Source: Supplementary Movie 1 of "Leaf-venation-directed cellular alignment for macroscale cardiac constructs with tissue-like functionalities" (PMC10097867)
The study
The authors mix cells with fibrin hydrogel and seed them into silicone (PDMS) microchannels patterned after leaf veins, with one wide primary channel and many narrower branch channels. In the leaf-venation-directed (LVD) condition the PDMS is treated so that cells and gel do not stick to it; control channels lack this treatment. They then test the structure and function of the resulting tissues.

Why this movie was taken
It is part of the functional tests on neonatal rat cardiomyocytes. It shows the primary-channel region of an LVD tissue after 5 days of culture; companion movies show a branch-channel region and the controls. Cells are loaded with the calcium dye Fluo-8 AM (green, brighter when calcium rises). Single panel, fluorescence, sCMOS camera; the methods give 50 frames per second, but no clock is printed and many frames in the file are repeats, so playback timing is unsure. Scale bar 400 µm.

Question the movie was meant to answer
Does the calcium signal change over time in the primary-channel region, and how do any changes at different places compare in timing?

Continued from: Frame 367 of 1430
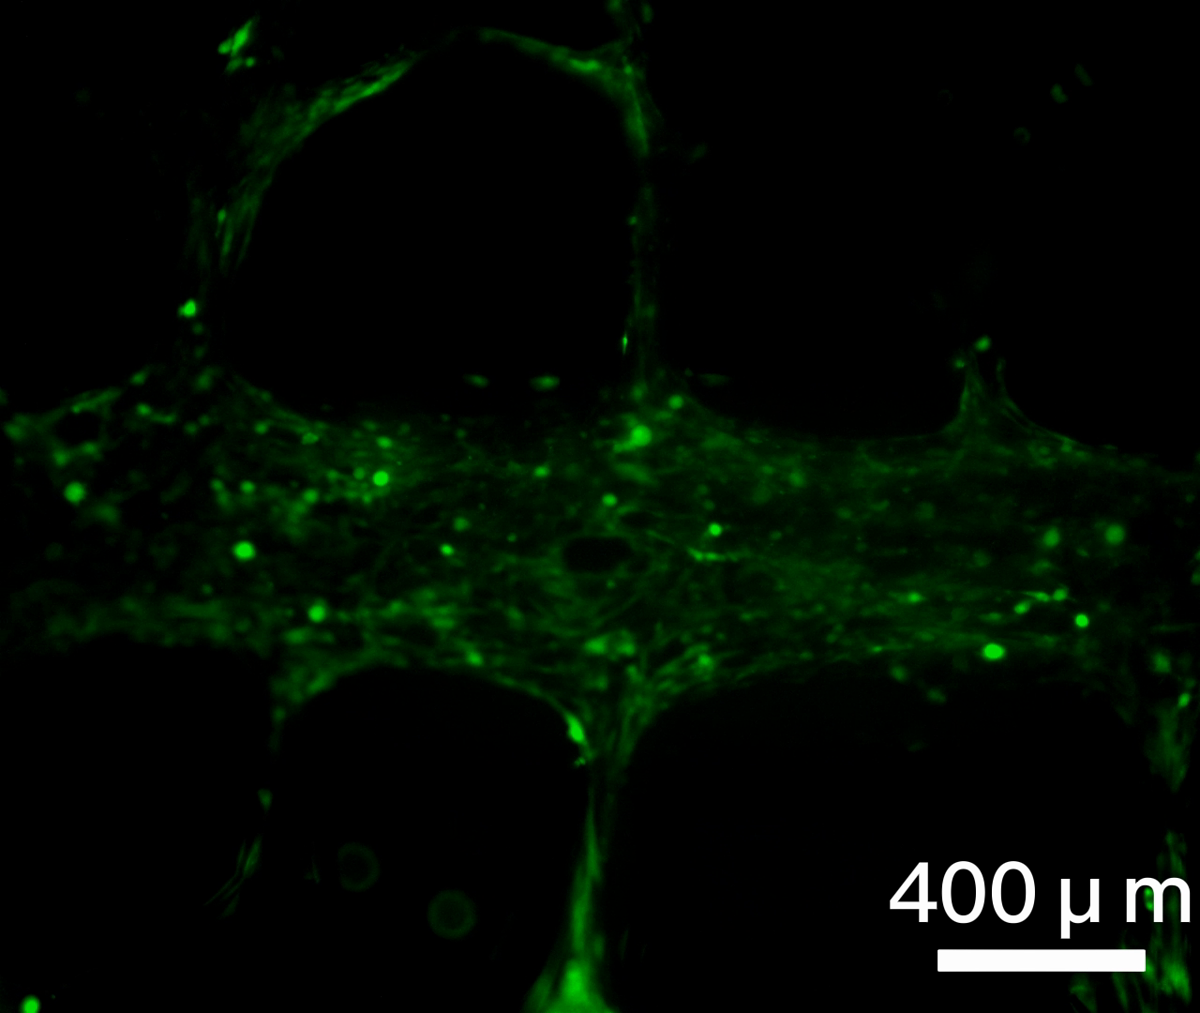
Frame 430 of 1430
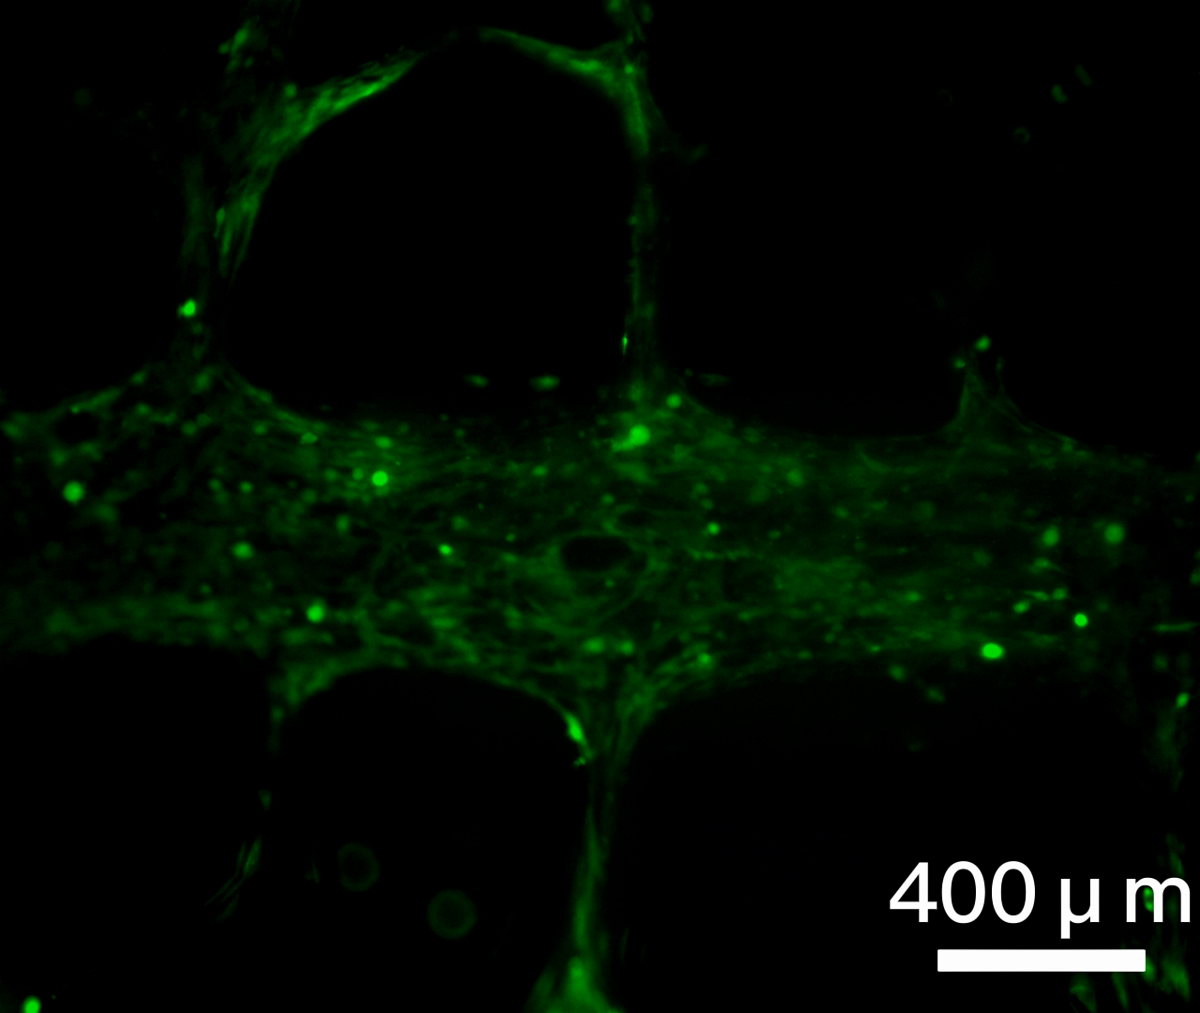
The cardiomyocytes finish clearing calcium, rest in diastole, then fire a sixth beat. Fluo-8 falls to a low level by about frame 415 and by 430 is rising across the tissue, furthest along in the upper arch. Strip cells have moved only 1–2 µm, so calcium again leads shortening.

The regions are not at the same stage. Measured against the last beat, the arch has completed about 55–65% of its rise, the left and central strip 35%, the right strip and stump about 25%, and the right-edge tissue and lower branch about 20%. This is the fourth beat in a row with the arch ahead and the lower branch behind, so excitation probably again enters from the arch side and spreads by gap junctions. Smaller or slower transients would not easily explain it, because the lower branch kept pace with the strip at 145.

The small cell above the central hole and the upper-left cluster fade while the muscle rests. The cluster's fading fits the end of a delayed response; the small cell has no fixed relation to the beat.

This beat starts about 95 frames after the fifth. The recent gaps are thus about 72, 53, 71 and 95 frames, all shorter than the quiet period before frame 145, so spontaneous pacing is irregular, with a fast run that is now slowing.

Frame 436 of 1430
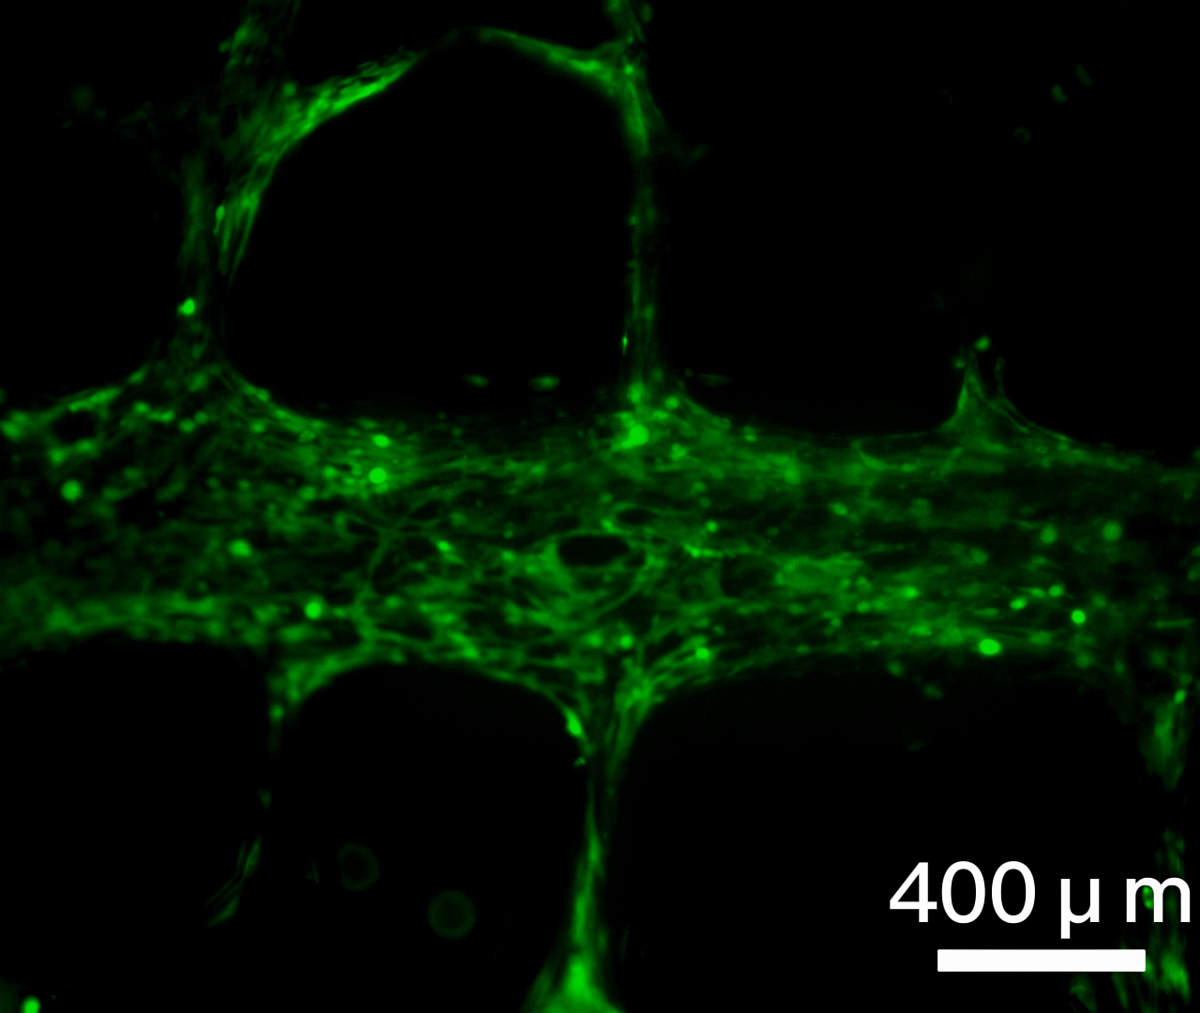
The cardiomyocytes complete the upstroke of the sixth beat, so frame 430 caught them partway through calcium release. In six frames Fluo-8 rises strongly through the central and right strip, around the hole, in the stump, the lower branch and the right-edge tissue. The inner left limb and right limb of the arch gain less, because they were already well up. The late regions therefore reach a full transient rather than a small one, which favours later activation of the lower branch and right edge. Excitation probably enters from the arch side and spreads by gap junctions, although different release kinetics could add to the arch's lead. Any delay is less than one distinct image, and the uncertain playback rate prevents a speed estimate.

Shortening now begins: strip cells shift about 5–9 µm toward the arch side and slightly leftward, while cells lying free above the strip stay put. Cells near the lower margin move most and those near the upper margin least, so the strip narrows across its width. Both ends drift the same way, with little shortening along the channel, probably because muscle continuing beyond the field holds the strip at each end and partly pulls it along.

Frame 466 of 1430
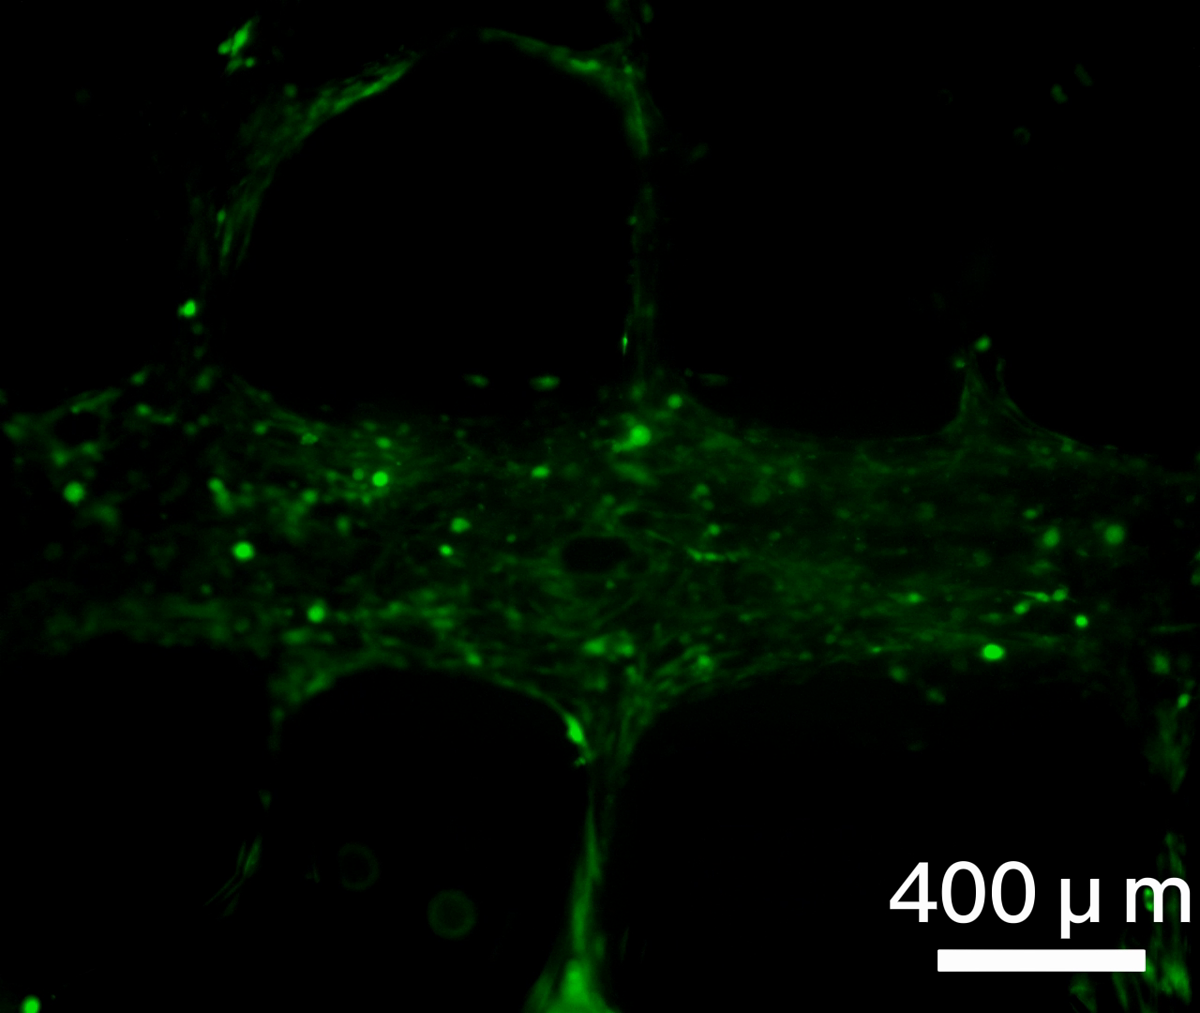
The cardiomyocytes clear the calcium of their sixth beat and relax. Fluo-8 has fallen only slightly in the strip by frame 445, drops fastest from there to about 460, then slows. Recovery is ordered: at 451 the left arch limb and central strip keep about half of their rise, the right arch limb and stump about 70%, and the right-edge tissue and lower branch 85–90%. At 466 the last two still keep 40–50%, against about 20% in the strip. The lag exceeds the delay at onset, so slower clearance or longer action potentials in these regions probably add to late activation.

The strip recoils about 5–10 µm, mostly between 451 and 460, away from the arch and so reversing the earlier shortening. Because calcium is already well down in the strip, relaxation is the best reading.

Two other responders differ. The upper-left cluster brightens by 445, soon after the upstroke, as it did after the fifth beat. A cell above and left of the central hole lights only between 460 and 466. This is the cell that lit around frame 280 and stayed bright through the fifth beat, not the small cell just above the hole. Since most of the recoil is over, movement into focus is an unlikely cause; slow, independent calcium release in a poorly coupled or non-muscle cell is more plausible.

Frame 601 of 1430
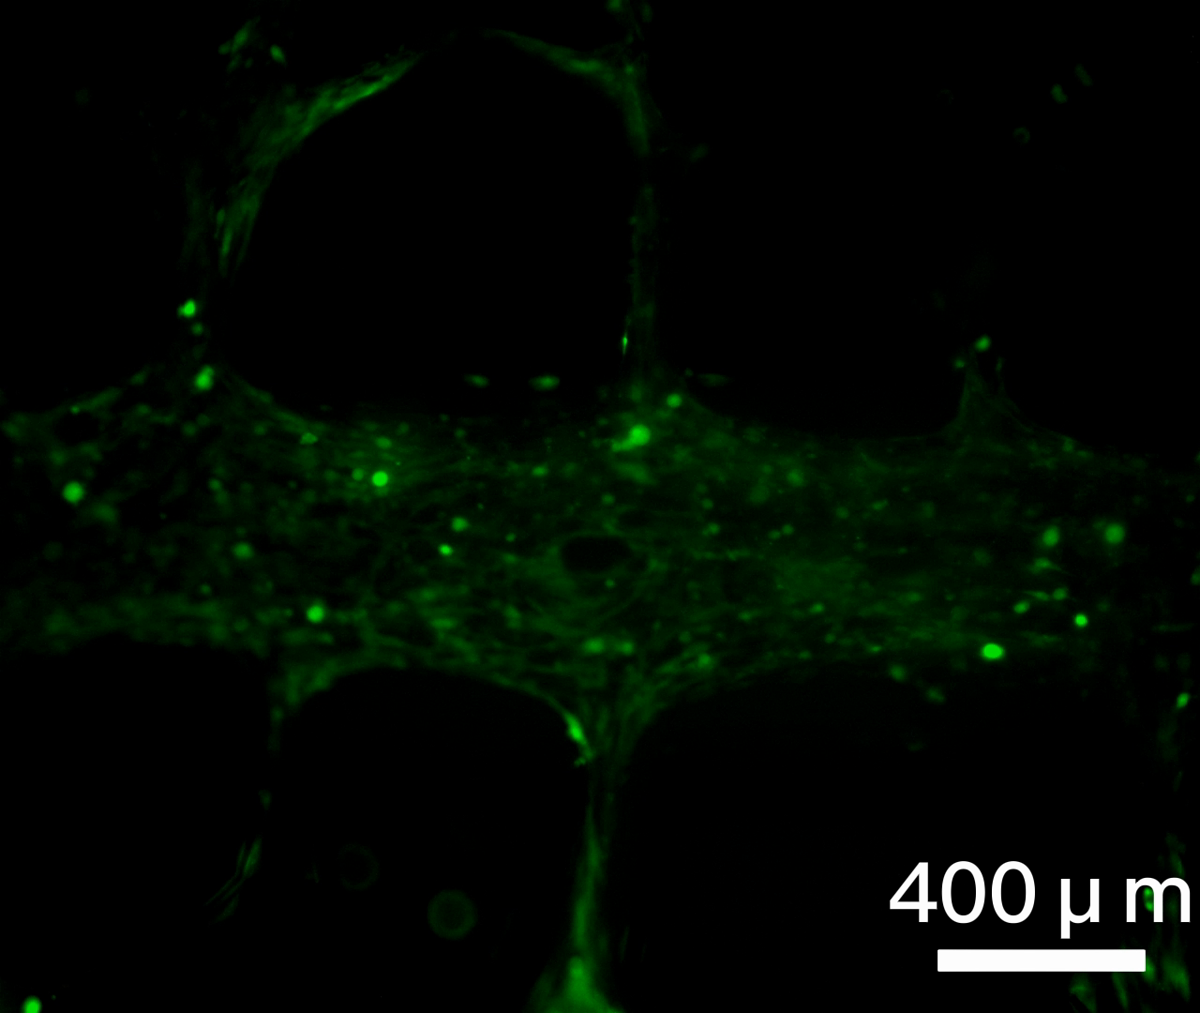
The cardiomyocytes rest through a long diastole, then begin a seventh beat. Fluo-8 keeps falling to about frame 530, stays low to 595, and by 601 is starting to rise. Cells have barely shifted, so this is early in the upstroke, before much shortening.

The order differs from the last four beats. Against the sixth beat's peak, the lower branch and the strip's lower left margin have risen by about 30–45%, the arch and the rest of the left strip by about 20%, the central strip by 17%, and the stump and right edge by under 10%. The lower branch, which trailed at 217, 265, 337 and 430, now leads, and the arch has lost its large lead. Excitation therefore probably enters from the left or lower-left side this time. A change of route is more likely than fixed regional kinetics, since the same regions swap order; the right edge trails in both.

This beat starts about 173 frames after the sixth, nearly twice the last gap and over three times the shortest, so the fast run has ended along with its arch-first order. Two competing pacemaker sites would explain both changes, but neither is visible.

During rest, the small cell just above the central hole flashes around 529–538 and another, at the mouth of the lower branch, around 574–580. Neither recruits visible neighbours, which favours spontaneous release.

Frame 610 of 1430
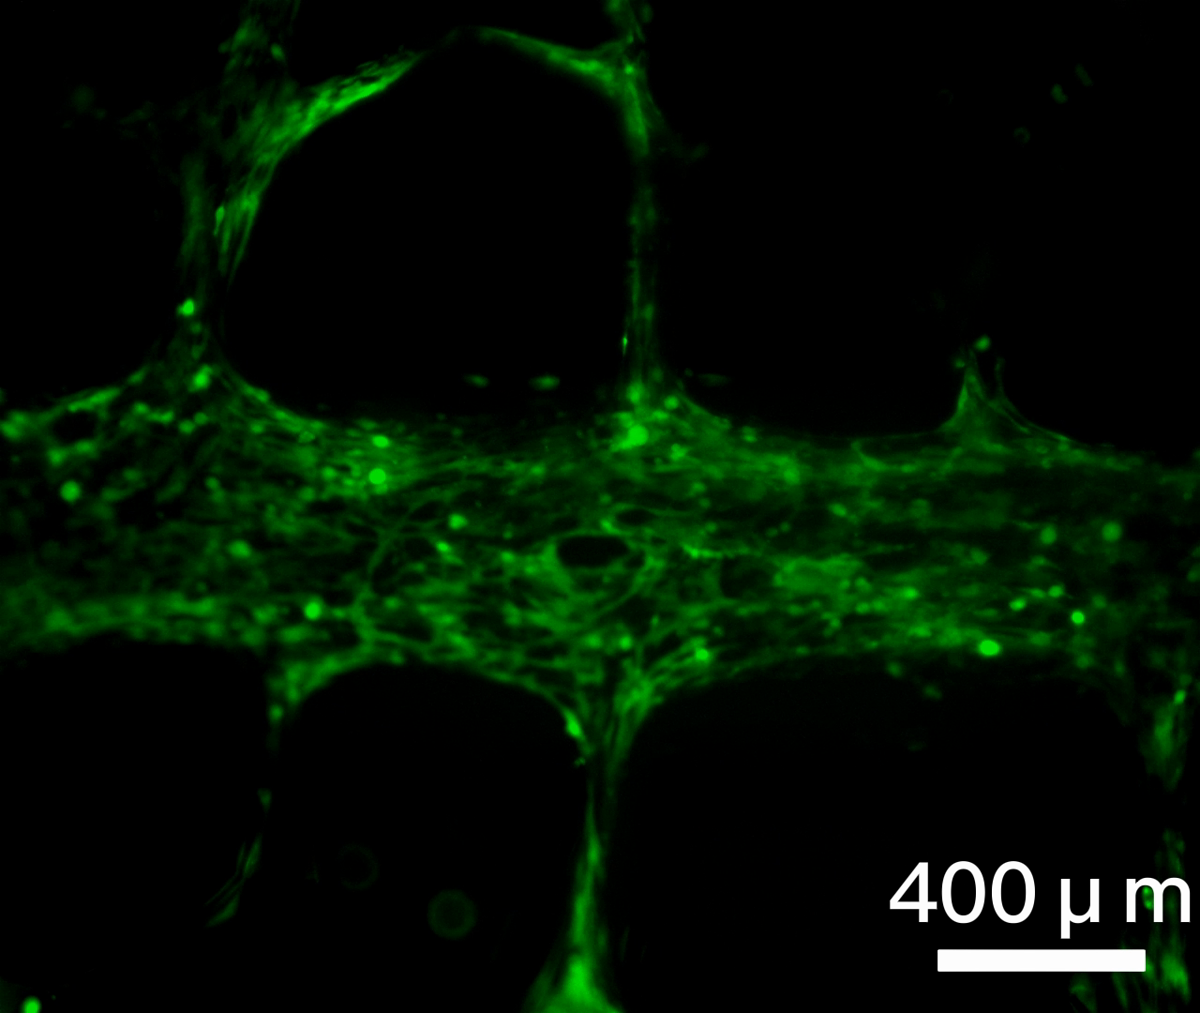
The cardiomyocytes complete the seventh upstroke, and calcium release now involves the whole connected tissue. Fluo-8 rises strongly within nine frames in the central and right strip, around the hole, in the stump and in the right-edge tissue. The regions that looked quiet at 601 were therefore recruited rather than skipped, which fits slightly later activation through gap junctions. The arch also brightens greatly, unlike its small gain at the end of the sixth upstroke, both because 601 caught an earlier point and because the arch no longer leads the lower branch. Entry from the left or lower-left remains the better reading for this beat, though the focus itself is out of view.

Shortening is under way: strip cells at both ends shift about 5–8 µm, again toward the arch side and slightly leftward, and the lower branch is drawn up about 7 µm, while cells lying free above the strip stay put. The direction matches the sixth beat although excitation seems to come from elsewhere, so it is probably set by how the tissue is anchored rather than by where the beat starts.

The cell that flashed at the lower-branch mouth gains little further signal as its neighbours fire, supporting independent calcium release.

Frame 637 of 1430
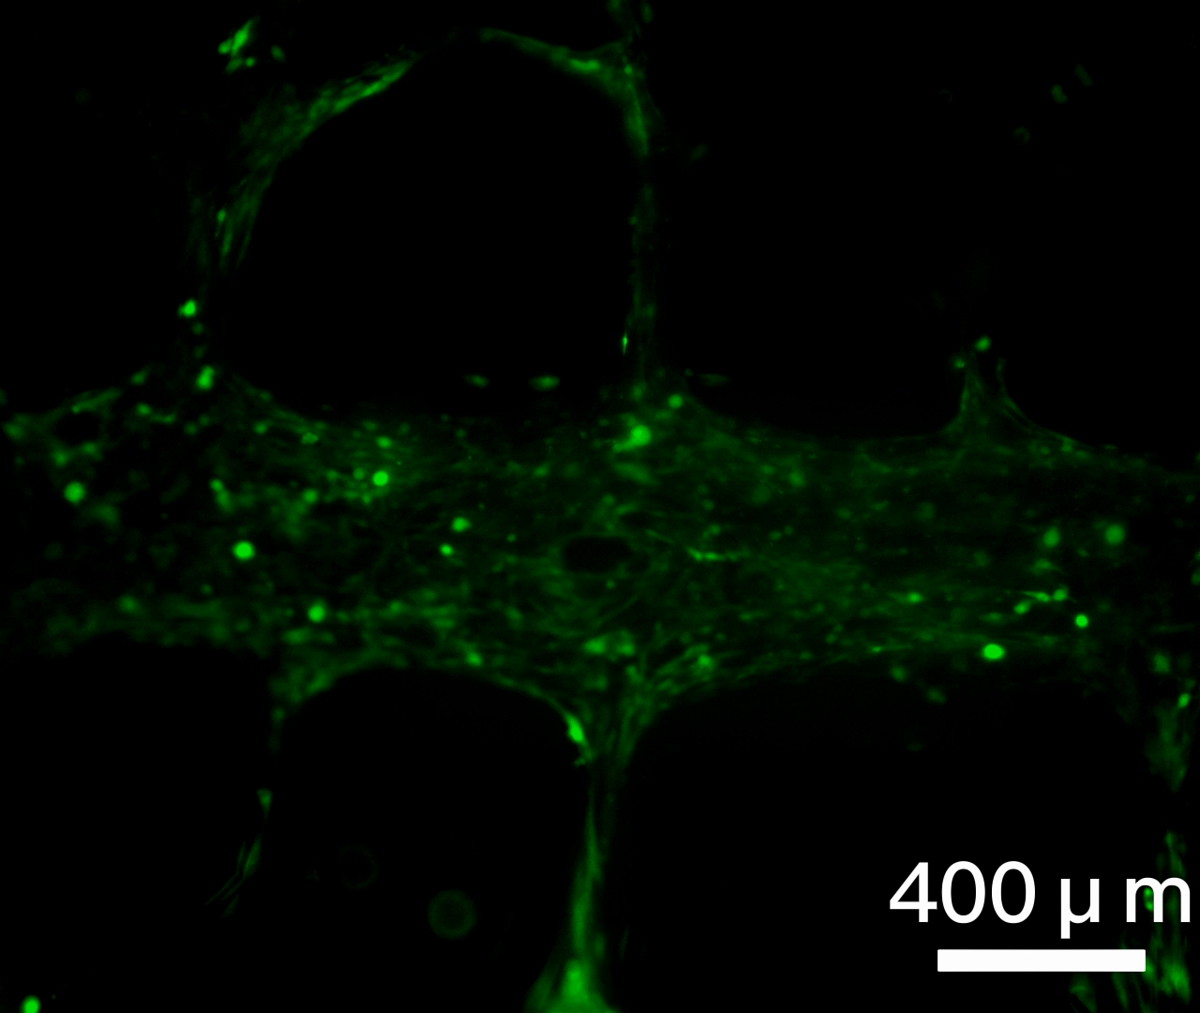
The cardiomyocytes end their seventh calcium transient and begin to relax. Fluo-8 holds near its peak to about frame 616, is clearly lower by 622 and continues down to 637. This fits removal by SERCA and sodium–calcium exchange overtaking release. Recovery is uneven again: at 637 the strip and left arch limb keep about 20% of their rise, the stump 30%, the right arch limb over a third, and the right-edge tissue and lower branch nearly half. The lower branch was early at this onset yet still recovers late, so its slow decay is a property of that region, perhaps slower clearance or a longer action potential, rather than a sign of late activation.

The strip recoils about 7–10 µm away from the arch, most of it after 622. Calcium is already falling by then, so relaxation is the best reading.

The upper-left cluster lights by 616, just after the muscle's upstroke, and stays bright as its neighbours dim. Its return after another beat strengthens the case for a delayed, beat-linked response. A round cell in the left strip also climbs from 610 to 622 and stays bright. It has done so after the earlier beats too, so it probably follows the muscle and clears calcium more slowly, although movement into focus could contribute.

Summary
Neonatal rat cardiomyocytes form a connected strip with thinner branches, and all main regions share every beat. In heart muscle generally, L-type channels and ryanodine receptors raise calcium, the myofilaments shorten, and SERCA and sodium–calcium exchange clear it. Fluo-8 and cell movement fit this cycle, though neither identifies the channels or pumps.

The movie opens with calcium raised and falling. Beats then start at about frames 145, 217, 265, 337, 430 and 601, so seven transients are seen by 637; five more follow, at about 760, 910, 1066, 1216 and 1360. Each image is repeated six to nine times, giving 200 distinct images; most of the rise takes one or two of these, and decay lasts longer. Peaks vary little. Calcium leads movement: at 337 cells have shifted 2–4 µm, by 343 6–11 µm, and they recoil after calcium falls. A few cells respond late or alone. The true time per image is unsure.

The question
Yes, calcium changes over time: it is high across the tissue at 151, 223, 274, 343, 436 and 610, and low at 136, 331 and 595. Strip, arch, stump, lower branch and right edge join each beat, so the primary channel is nearly synchronous, probably through gap junctions. In the control primary channel (Supplementary Movie 3) signals are weaker, scattered and poorly correlated between places.

Small, repeatable differences remain. The right edge reaches half-rise about 0.15–0.4 of a distinct image after the central strip in every beat, and half-decay about one image later. The lower branch also recovers more than one image late on average. Conduction speed cannot be given without a sure frame time.

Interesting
First, two activation orders appear. At 217, 265, 337 and 430 the arch leads and the lower branch trails; at 145, at 601 and in the later beats the arch loses this lead and the lower branch keeps pace or nearly so, with the left side generally early. The arch-first beats form a fast run, 53–95 frames apart, against 140–173 otherwise. Two pacemaker sites probably compete; in mouse ventricular cultures the site of origin also switches often (PMC9541716). The switch is well supported, its cause is a guess. Voltage mapping of the whole network, then cutting the arch, would test it.

Second, contraction draws the strip toward the arch and narrows it by about 2%, with little shortening along the channel, whichever order is used. Anchorage probably sets this direction. Wide-field strain mapping and cutting branches would test it.

Third, single cells differ. The upper-left cluster usually follows a beat late, but skips those at 265 and 1216 and fires alone near 52–58; a round left-strip cell follows every beat with slow decay; cells around the hole fire at no fixed phase. They may be weakly coupled myocytes or fibroblasts. Cell-type markers with a gap-junction blocker would test this.

